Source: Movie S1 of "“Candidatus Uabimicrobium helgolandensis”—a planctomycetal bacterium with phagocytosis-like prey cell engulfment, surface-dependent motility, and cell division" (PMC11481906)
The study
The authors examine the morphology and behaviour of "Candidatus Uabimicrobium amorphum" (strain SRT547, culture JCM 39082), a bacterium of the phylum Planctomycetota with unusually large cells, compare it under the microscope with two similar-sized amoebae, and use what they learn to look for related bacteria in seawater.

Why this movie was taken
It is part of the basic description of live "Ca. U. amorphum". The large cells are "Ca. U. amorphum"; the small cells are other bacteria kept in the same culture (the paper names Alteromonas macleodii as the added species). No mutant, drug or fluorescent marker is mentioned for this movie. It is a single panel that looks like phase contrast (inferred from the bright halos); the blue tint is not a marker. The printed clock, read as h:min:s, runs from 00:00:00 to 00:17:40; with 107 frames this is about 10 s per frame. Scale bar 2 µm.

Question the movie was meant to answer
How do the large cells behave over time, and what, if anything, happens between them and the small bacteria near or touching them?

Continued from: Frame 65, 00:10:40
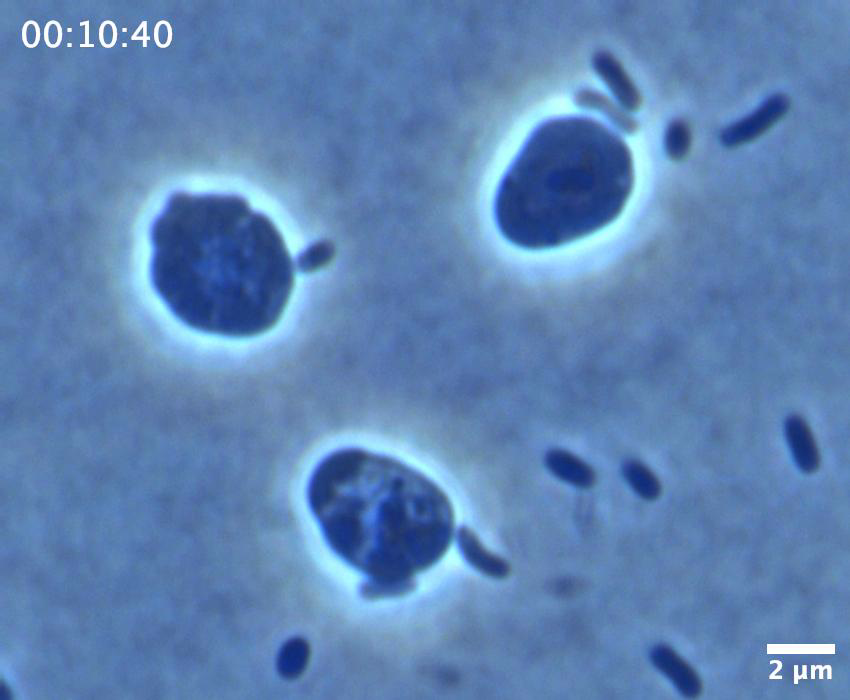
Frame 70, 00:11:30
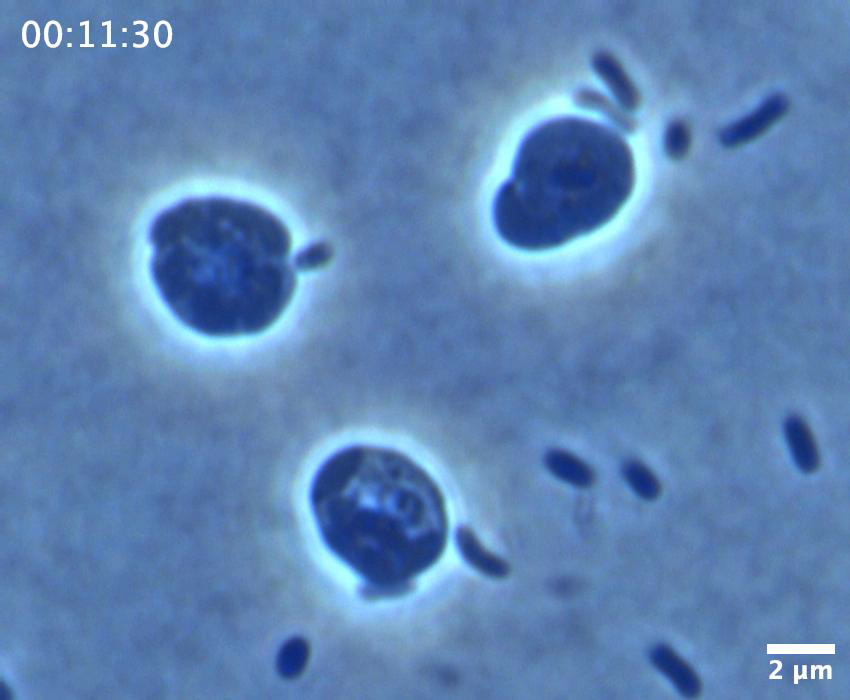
The oval predator now makes its most sustained infolding so far. A crease appears by 10:50 and deepens steadily through 11:30, setting off one end as a lobe, while its dense body remains in the larger part. Local envelope tension is probably holding the fold open. Early division cannot be excluded, but this cell's earlier creases relaxed.

In the mottled predator, the puckers away from its bacterium smooth out by about 11:10. By 11:30 a cleft opens right beside the prey contact, with a smaller notch on the opposite side. The rod, still until now, may just be starting to move: its outer pole lies about 0.06 µm nearer the cell from 11:20. That is close to the limit of what can be seen. The cleft could be a feeding cup; it lies next to the rod rather than around it, and the paired dents also fit a band of tension across the cell.

The formerly lobed predator rounds up and withdraws about 0.3 µm from its stationary rod, so that contact was again temporary. The small ringed body on its prey-facing side persists, resembling a vacuole with contents, though no prey was seen entering there.

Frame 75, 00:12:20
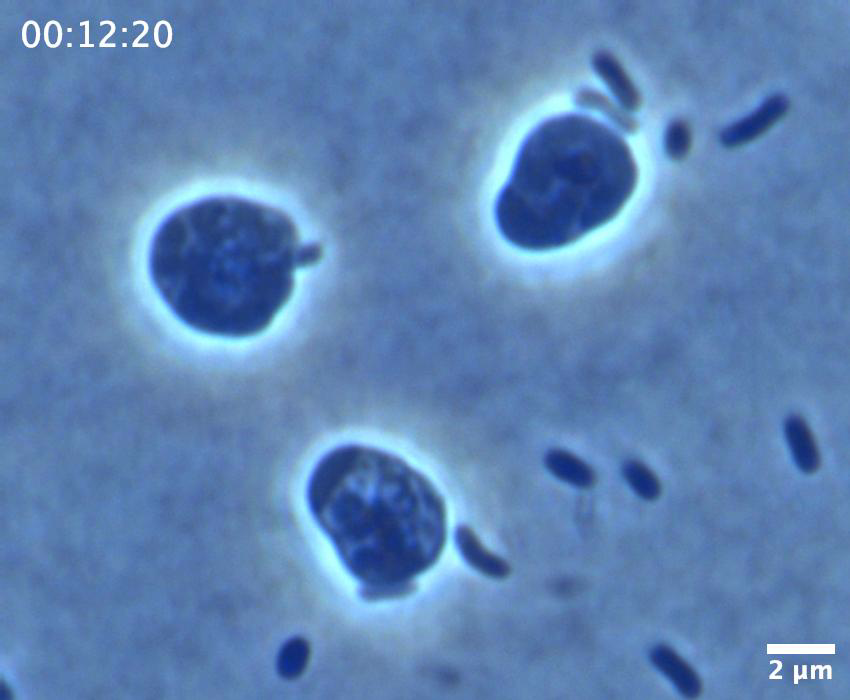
The mottled predator starts to take in its bacterium, pole first. The cleft beside the contact closes by about 12:00 and the margin now meets the rod directly. The rod swings into line with the entry point and its outer pole moves 0.3-0.4 µm toward the predator between 11:30 and 12:20, while the free rods stay put. Its exposed part shortens from about 1.2 to 0.75 µm and slims. The predator margin advances little, so envelope spreading alone does not explain this; inward pulling through an attached pole would. The rod could instead be tilting out of focus. Because the movement begins with the cleft at 11:20-11:30, that cleft was probably an early step of uptake and not tension alone.

The formerly lobed cell pinches beside its cap at 11:50, then relaxes. Its ringed body dissolves into granules, weakening the vacuole reading, and its pole-on rod remains separate. The oval's crease opens into a shallow dent, making division less likely, while its dense body turns further inside the larger part.

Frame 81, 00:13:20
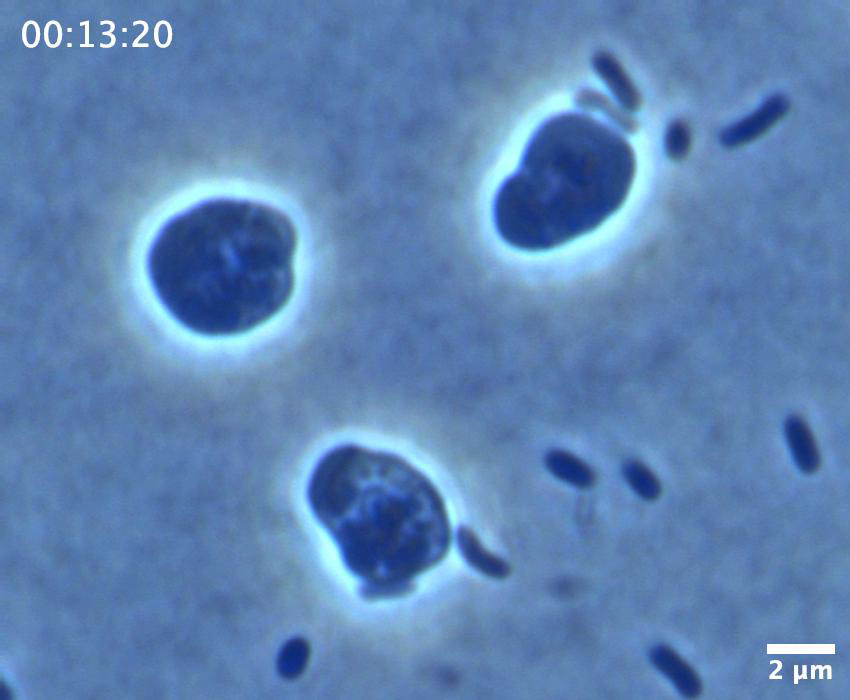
The mottled predator swallows its bacterium, pole first. The rod's exposed part, about 0.75 µm long at 12:20, shortens steadily to a nub by 12:50-13:00 and is gone by 13:10. Its outer pole moves inward while the predator margin barely advances, so the prey is drawn in rather than overgrown. Small lobes flank the entry point, leaving a notch at 13:10 that shallows to a dent by 13:20, probably as the envelope closes behind the prey. Directly behind the entry, at 13:10-13:20, a dense, rod-shaped body extends inward in line with the vanished rod, set off by pale lines. It is most likely the prey itself, surrounded by infolded envelope or a forming vacuole. Tilting or slipping beneath the cell is now less likely. From the rod's first movement at 11:20, intake took just under two minutes, after about 11 minutes of mostly maintained contact, so the rod's long stillness did not rule out attachment, and pursuit was unnecessary. The pulling force remains unseen.

The formerly lobed cell dents and relaxes around 13:00 without taking its pole-on rod, while the oval's crease re-deepens without prey.

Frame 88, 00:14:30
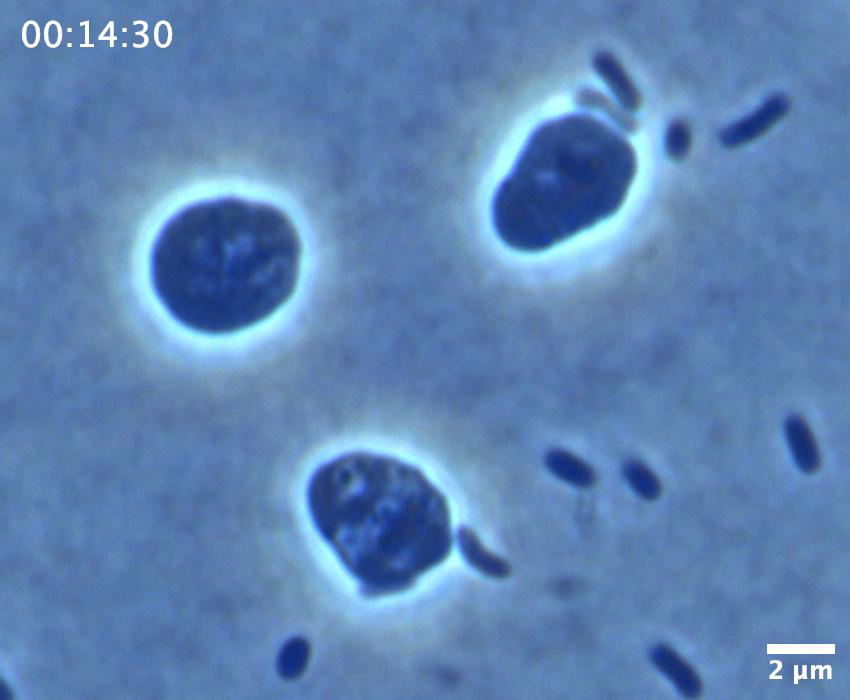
The mottled predator closes over its prey, which stays visible inside as a dense rod. The entry dent bulges outward by 13:30, leaving a thin pale arc just beneath the margin, and by 13:40 the outline is smooth. Behind it lies a rod-shaped body about 1.3 µm by 0.6 µm, nearly the size of the bacterium that disappeared, bordered by pale patches. It starts in line with the entry axis and by 14:30 has turned by some 35°, hardly moving inward. The match in place, axis and size strongly supports uptake and retention; the pale border could be the vacuole space. Other dense patches in this cell are as dark, so the identification rests on following this one from the entry site. Digestion cannot be judged.

The formerly lobed predator shows a brief groove beside its cap at 13:30, then rounds up. Its cap becomes streaked, and at 14:30 a small dark-centred ring appears within it, either a vacuole or a pale gap around cytoplasm. The flat body under its lower end begins to darken and is slightly drawn in. Its pole-on rod remains outside at the margin, so contact does not promptly trigger uptake. The oval's crease opens to a shallow dent, again arguing against division.

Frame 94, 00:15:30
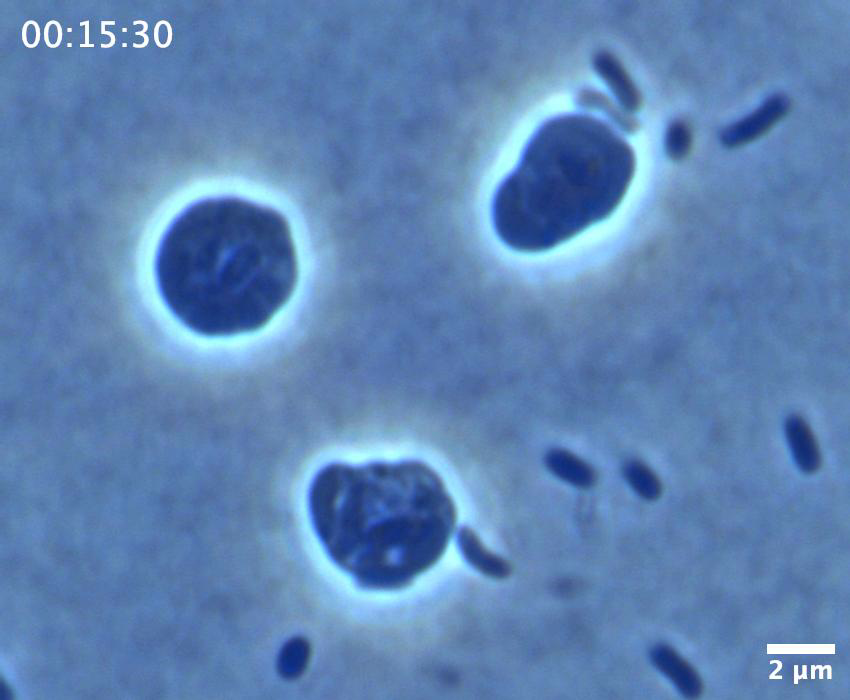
The mottled predator carries its swallowed rod deeper. The dense body that formed behind the entry site moves about 0.6 µm toward the cell centre between 13:30 and 15:30 and turns to roughly 45°, keeping close to 1.4 µm by 0.6 µm. By 15:20-15:30 two pale lines outline it on both sides, as a vacuole around prey would. The cell also becomes rounder and slightly more compact, with no rod re-emerging. The rod has kept its outline for more than two minutes inside, so it has not visibly broken up.

The formerly lobed predator loses its small dark-centred ring by about 14:50, favouring a passing gap in the cytoplasm over a lasting vacuole. A notch forms above its prey contact at 15:20 and fades by 15:30 as the upper margin caves in, while a dense cap reforms. The flat body at its lower end is changing from pale to dense and is partly drawn into the outline by 15:30. This repeats what the flank body did before it was drawn in at 4:20, so a second side-on uptake may be starting; a retracting flap is the alternative. The pole-on rod stays outside.

The oval's side crease deepens again without prey.

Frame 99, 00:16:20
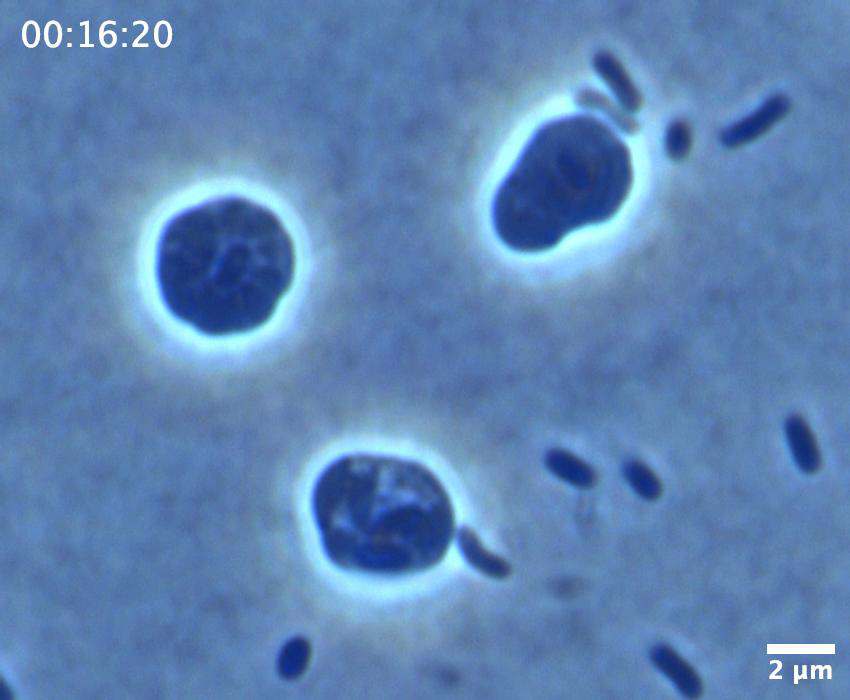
The formerly lobed predator draws in the flat body at its lower end, a probable further uptake. At 15:30 this body still bulges from the cell. By 15:50 it is a dense rod flush with the margin, and by 16:10-16:20 it lies within a smooth outline as a dense body about 1.5 µm by 0.65 µm with a pale border. Its outer edge moves in by some 0.4 µm over this interval, and nothing is left behind on the glass. It had kept its place for over 13 minutes, so an adhering bacterium taken side-on is likelier than an envelope flap, though a retracted flap would look similar. The upper dent fills out simultaneously, while dense masses and pale spaces regroup. The pole-on rod stays outside.

In the mottled predator, the swallowed rod's outline blurs at 16:00-16:10 as the pale streaks branch, then a dense elongated body stands out again at 16:20 in almost the same place, now steeper. It is probably the same rod turning, seen less clearly for a moment, but the link is weaker here. The margin becomes scalloped, with a notch by 16:20.

The oval pinches from both sides into a waist, then one side relaxes while the other stays indented, favouring shifting tension over division.

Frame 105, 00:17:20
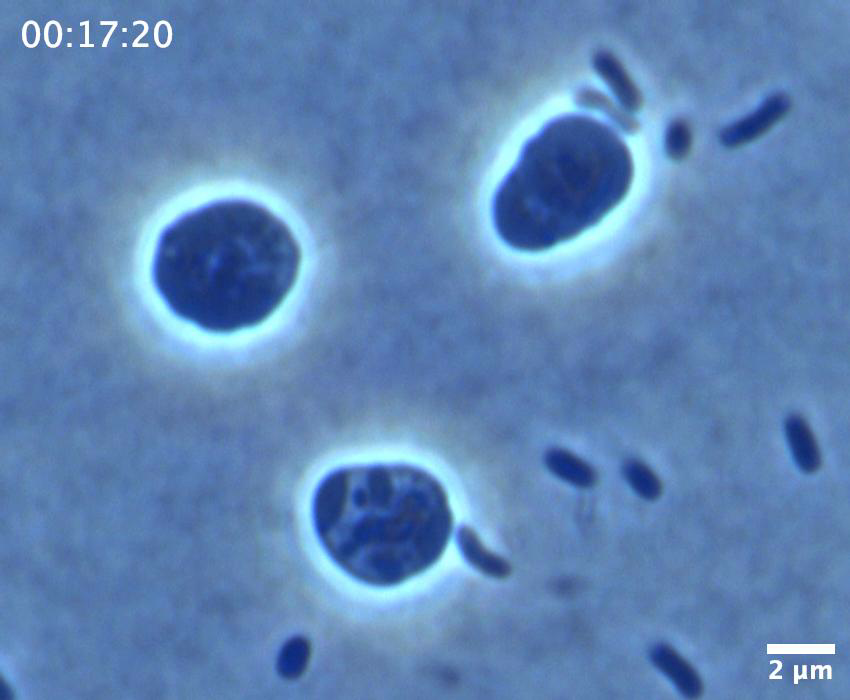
The formerly lobed predator appears to move its lower rod-like body deeper while mixing its other contents. At 16:30 this body joins a dense arc and pale space opens beneath it; by 16:40 an elongated dense body lies several tenths of a micrometre further in, and one about 2 µm long remains there through 17:20. This fits prey carried inward, but it touches other dense masses, so a cytoplasmic strand could have taken its place. From 16:50 a separate rounded mass fills the lower end as it bulges outward, probably cytoplasm. Beside the dense cap, a small dark body, roughly 0.5 µm across, becomes distinct in pale space around 16:50-17:00 and lasts through 17:20. It could be vacuole contents or a strand seen end-on. The pole-on rod remains outside.

The mottled predator loses its notch and most scallops while broadening. Its dense elongated body, steep and clear at 16:30-17:00, then loses its sharp border among pale specks. The swallowed rod has not re-emerged about four minutes after disappearing; fading outline could mean a change of focus or the start of breakdown.

The oval's deep side indentation fills out, so its waist was reversible and probably not division.

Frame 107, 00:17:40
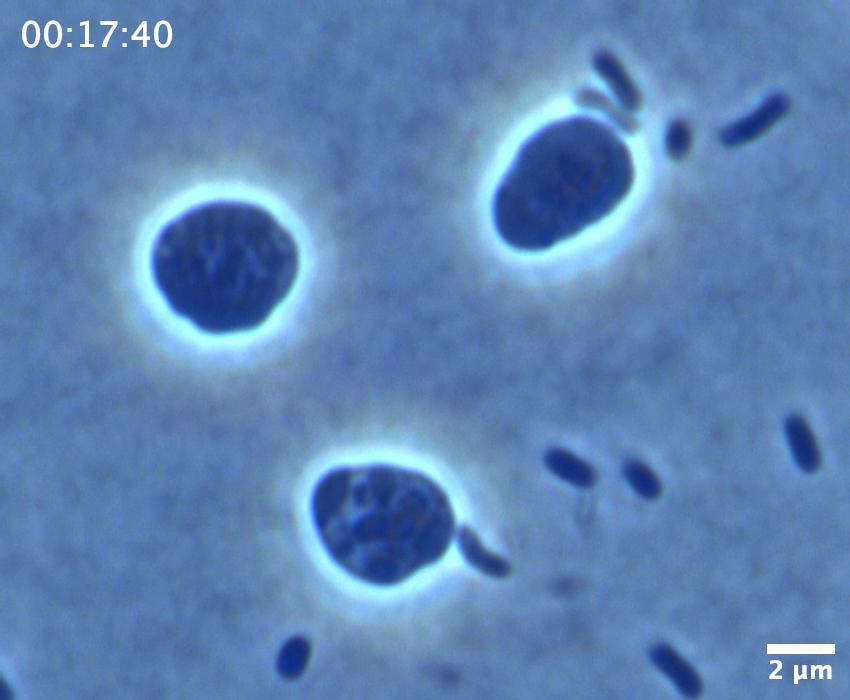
The three predators end the movie still reshaping in place, with one well-supported meal and two probable ones between them. In the formerly lobed cell, the upper margin dents and the lower margin beside the prey contact flattens by 17:40, while the side between them pushes toward its pole-on rod and narrows or closes the gap. The rod stays put, so the predator's own movement again makes this contact. A dense elongated body still lies above the lower end, where the second flat body went in. The small dark body beside the cap elongates and becomes less distinct, favouring a cytoplasmic strand over lasting vacuole contents.

The mottled predator puckers again, with shallow notches flanking its lower end, as pale specks regroup into central streaks. Its swallowed rod has not reappeared and its outline is no longer sharp. The oval's remaining side dent almost disappears, further evidence against division; its own dense body has softened too.

Overall, continual envelope remodelling occurred with or without prey. Contact alone did not ensure uptake, since one pole-on rod was never taken, and no predator pursued prey. Digestion and the force generator remain unresolved.

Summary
"Ca. U. amorphum" appears to feed by keeping a flexible envelope in motion and drawing in bacteria that already touch it. From 0:00 to 17:40, all three predators creased, bulged and relaxed within tens of seconds without travelling. The mottled cell touched one rod from the start, with contact broken around 8:50-9:20. From 11:20 the rod moved inward pole first, and its exposed part was gone by 13:10. A dense rod of matching size then lay behind the closed entry, moved about 0.6 µm inward and turned to about 45° by 15:30, and was less certain after 16:00.

The formerly lobed cell probably took in two flat bodies lying lengthwise against it. Each stayed nearly fixed for minutes, turned from pale to dense, and was drawn inside the outline (3:20-4:20 and about 14:40-16:20). Retracted envelope flaps would look similar. It repeatedly met and left a third, pole-on rod but never took it. The oval held a prey-sized dense rod throughout, probably an earlier meal; its creases reopened, arguing against division. Earlier work supports engulfment by surface invagination into phagosome-like vacuoles; an actin-like driver remains a proposal [PMC6906331].

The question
The movie answers the question largely, except for killing and digestion. The large cells reshape continually while staying in place, and the nearby bacteria are mostly still (compare 0:00, 3:50, 9:50 and 17:40). Uptake of one bacterium by the mottled cell is well supported: the rod is outside at 9:50, shortens from 11:30 to 12:50, is absent outside at 13:10, and a rod-shaped body can be followed inside from there to 15:30. Slipping beneath the cell is now unlikely. Two side-on uptakes by the formerly lobed cell are probable (compare 3:10 with 3:50 and 4:20, and 14:30 with 15:50 and 16:20), but those bodies cannot be followed securely once inside. Contact alone did not ensure uptake, since the pole-on rod of that cell remains outside at 17:40. Pursuit was not seen.

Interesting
1. Uptake was delayed and then fast: about 11 minutes of mostly maintained contact preceded just under two minutes of intake, and the flank body waited over 3 minutes before going in within about one. A late trigger, such as firm adhesion or local envelope readiness, could explain this. With so few events confidence is low. Many contacts could be timed with fluorescent prey and a predator membrane dye, using confocal stacks.

2. Prey may be taken either by a pole or along its whole side. In the formerly lobed cell, a deep cleft opened at the end of the flank body at 2:50, shortly before it was drawn in; in the mottled cell a cleft opened beside the rod at 11:30. Yet creases also form without prey, as in the oval at 13:20, so the same force-generating system might serve both. Confidence is high for the creasing, moderate for side-on uptake, low for the link. Labelling the actin-like protein, or disrupting it if genetics or specific inhibitors become available, would test this.

3. Bodies inside turn while the cells stay put. The oval's dense rod, about 1.4 by 0.7 µm, kept its size but turned by roughly 100° between 7:20 and 13:10, and the mottled cell's swallowed rod turned as it moved inward. Vacuoles carried by cytoplasmic flow could explain this; the oval's body could instead be a dense part of its own cell. Confidence is high for the turning, moderate for prey. Prey labelled before feeding would identify these bodies and show when they break up.

